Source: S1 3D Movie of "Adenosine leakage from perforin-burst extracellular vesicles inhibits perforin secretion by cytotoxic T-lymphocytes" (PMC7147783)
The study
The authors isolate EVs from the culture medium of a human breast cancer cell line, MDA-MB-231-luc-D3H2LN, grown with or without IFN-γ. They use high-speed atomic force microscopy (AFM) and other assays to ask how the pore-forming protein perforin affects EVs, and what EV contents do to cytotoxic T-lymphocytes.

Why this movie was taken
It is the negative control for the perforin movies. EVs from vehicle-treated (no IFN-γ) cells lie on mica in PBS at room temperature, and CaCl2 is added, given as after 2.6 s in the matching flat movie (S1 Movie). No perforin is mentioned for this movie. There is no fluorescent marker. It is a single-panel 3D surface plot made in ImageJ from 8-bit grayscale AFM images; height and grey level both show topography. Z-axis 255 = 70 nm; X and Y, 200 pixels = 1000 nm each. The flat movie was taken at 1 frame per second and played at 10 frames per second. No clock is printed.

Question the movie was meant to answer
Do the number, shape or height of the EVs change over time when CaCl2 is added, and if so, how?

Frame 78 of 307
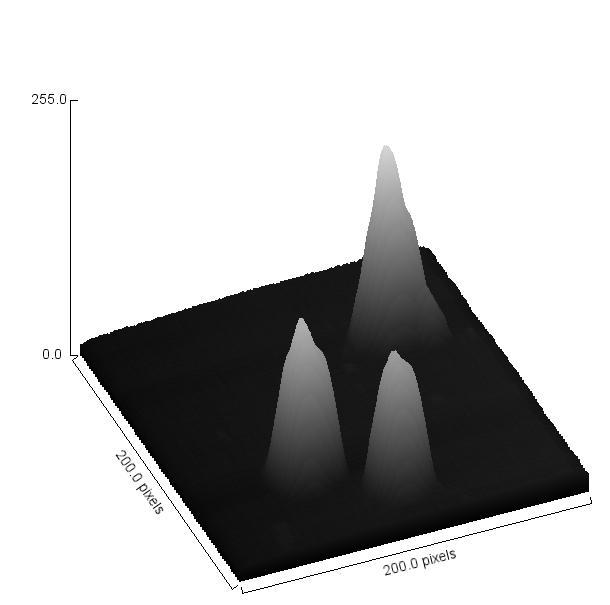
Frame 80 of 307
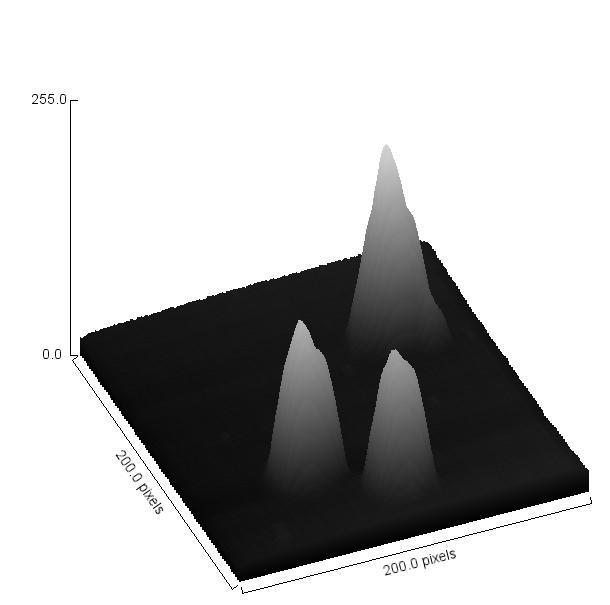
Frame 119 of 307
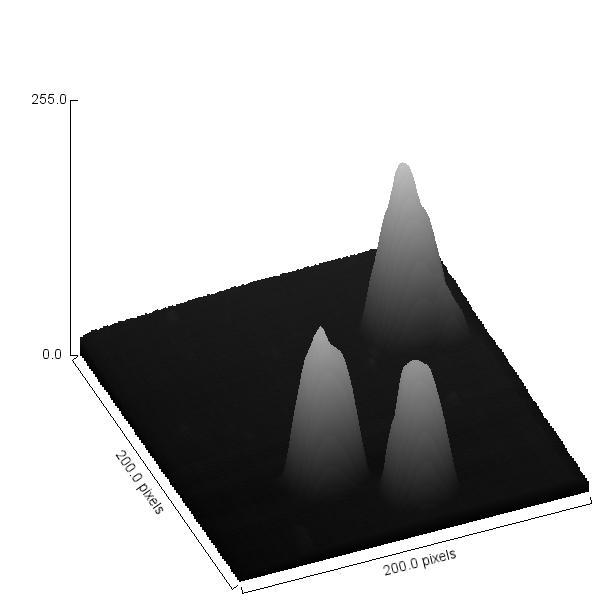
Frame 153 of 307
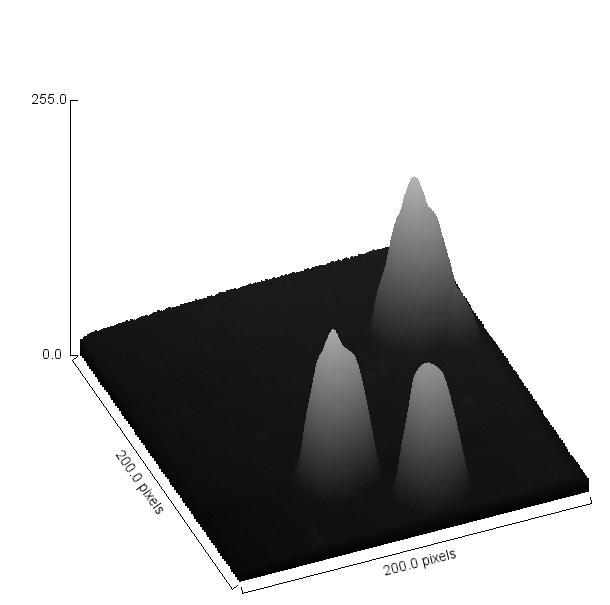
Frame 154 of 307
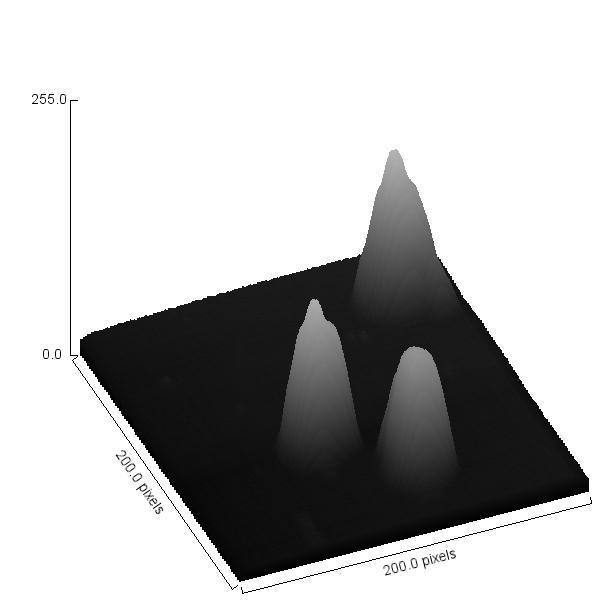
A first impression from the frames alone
One EV slowly loses about 20 nm of cap without perforin, then stops. Seen: the tallest EV changes from a pointed peak above a shoulder (frame 80) to a lower peak (119, 153) to a smooth dome (193–218), then holds to frame 307. Its shoulder, the small body at its foot and its base change little, and it never opens a hole or leaves a rim. The two neighbours, scanned by the same tip, do not sink at the same time. Inference: a limited amount of soft membrane or surface material is compressed, displaced or redistributed, rather than the vesicle emptying. This matters because the movie is the negative control: slow sinking alone is not specific to perforin. A slow Ca2+ effect or a small leak that equilibrates is not excluded.

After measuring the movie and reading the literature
Control vesicle loses height without listed perforin
In the one film with no listed perforin, the tallest of three vesicles from untreated cancer cells slowly lost about 17 of its 59 nanometres of height without bursting, although the paper says shrinkage before bursting was seen only in vesicles from interferon-treated cells exposed to perforin.

What cannot be tested comes first: scanning was never paused, tapping force is not recorded, and there is no calcium-free movie, so the cause is inferred. There is one perforin-free field with three vesicles.

What is seen: one of the three, the tallest, stays at about 59 nm for the first minute, then falls smoothly to 42 nm between frames 66 and 264 and levels off. The scatter is 0.8 nm. It is not a display effect: the background is constant and the small body at its foot stays near 20 nm. The 3D movie exaggerates the drop because its grey follows the average of the colour channels.

The first description needs two main corrections. The loss runs about 50 frames past the stated end. The two neighbours also sink, by about 7 nm each, though they had lost 1 nm or less when the tall one had lost 6. The reader was right that mainly the top goes: from frame 85 to 253 the area above 30 nm shrank 29%, above 20 nm only 4%, and the footprint grew about 4%.

I favour lowering of a soft vesicle top by scanning or relaxation on mica, at about even odds. Force-induced vesicle deformation is established. Evidence against my reading: apparent volume, which looks constant from start to end, fell 13% after a shared widening near frames 80-86, and 5-8% relative to the neighbours, so a partial leak is a real rival. Little outward spreading accompanies the loss. Vesicles in S2 and S4 held their height under scanning. Force drift alone fits poorly because the tall vesicle was not the most responsive to the shared disturbance near frame 49.

The value is in the comparison. The paper says pre-rupture shrinkage was seen only in IFN-gamma vesicles and reads shrinkage as a second perforin mechanism. Two such vesicles lose 31% (S3) and 25% (S5). One of three vehicle vesicles in the control loses 28% with no perforin listed. Slow height loss alone is therefore not specific to perforin or IFN-gamma. It does not show that perforin has no effect: in S3 two neighbours stayed within about 4 nm while the centre vesicle collapsed. None of the three control vesicles burst, so the bursting claim is untouched.

The paper's text and AFM figures do not report this loss; the raw-images PDF was not opened. It is a new case of a known kind, and mainly a caution about a control.

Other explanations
1. Small leak or partial volume loss (about 20%). For: raw volume -13% from frame 86, -5 to -8% relative to neighbours. Against: neighbours' raw volumes also fell in that window (left 633,000 to about 578,000; right 493,000 to about 434,000), so part is shared; apparent volume includes tip widening.

2. Common force or setpoint drift with unequal softness (about 15% as sole cause). For: all three sink. Against: different time courses; the disturbance at frames 46-52 raised tall, left and right by 2.8, 2.8 and 4.5 nm, so the tall EV was not the most responsive; foot steady. Fast height fluctuations are uncorrelated (r 0.04-0.15), a weak test because they are noise-dominated.

3. Slow Ca2+ effect (about 10%). For: a disturbance at frames 26-28 fits the CaCl2 addition and the tall EV's decline starts about 40 s later. Against: no prompt change, no Ca-free control.

4. Display, plane or scale artefact (under 5%). Against: steady background; foot -4% while the tall EV lost 28%.

5. Unlisted perforin. The disturbance at frames 271-273 comes after the loss ends, so it cannot be the cause; perforin before the movie is not described but cannot be ruled out from pixels.

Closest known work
Nearest opened: PMC7147783 (source; passages): same kind of slow height loss, reported for IFN-gamma EVs with perforin; here a vehicle EV with no perforin listed.

PMC7396484 (passages): imaging force lowers and deforms vesicles, and they spread on surfaces; force and population comparisons, not one EV over minutes.

PMC7822188 (passages): tip deformation of plasma exosomes, reversible in liquid, irreversible in air; no time course.

Not opened, abstract opening only: PMC13019682 (MDA-MB-231 exosome deformation on immobilisation), PMC2672037 (liposome deformation to bilayer).

Left as new: the measured time course for 1 EV in the paper's own control, and its size beside the paper's shrinkage examples. None of the searches turned up such a trace.

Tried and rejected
Display rescaling or plane error: rejected. 'Neighbours do not sink': rejected over the movie, but true to within about 1 nm up to frame 153. 'Stops by frame 218': rejected, ends near 264. 'Base unchanged': my first report called this not upheld; corrected, since the widening is mostly a shared step near frames 80-86 and the footprint then grew about 4%. Constant volume: not upheld from frame 86 (-13%). Purely common tip force: weakened, not excluded. Widenings at frames 46-52 and 295-307 affect all EVs and were treated as scan or feedback disturbances; the first was left out of the piecewise fits. In S2, maximum tracking after bursting follows the rim, so only pre-burst values were used.

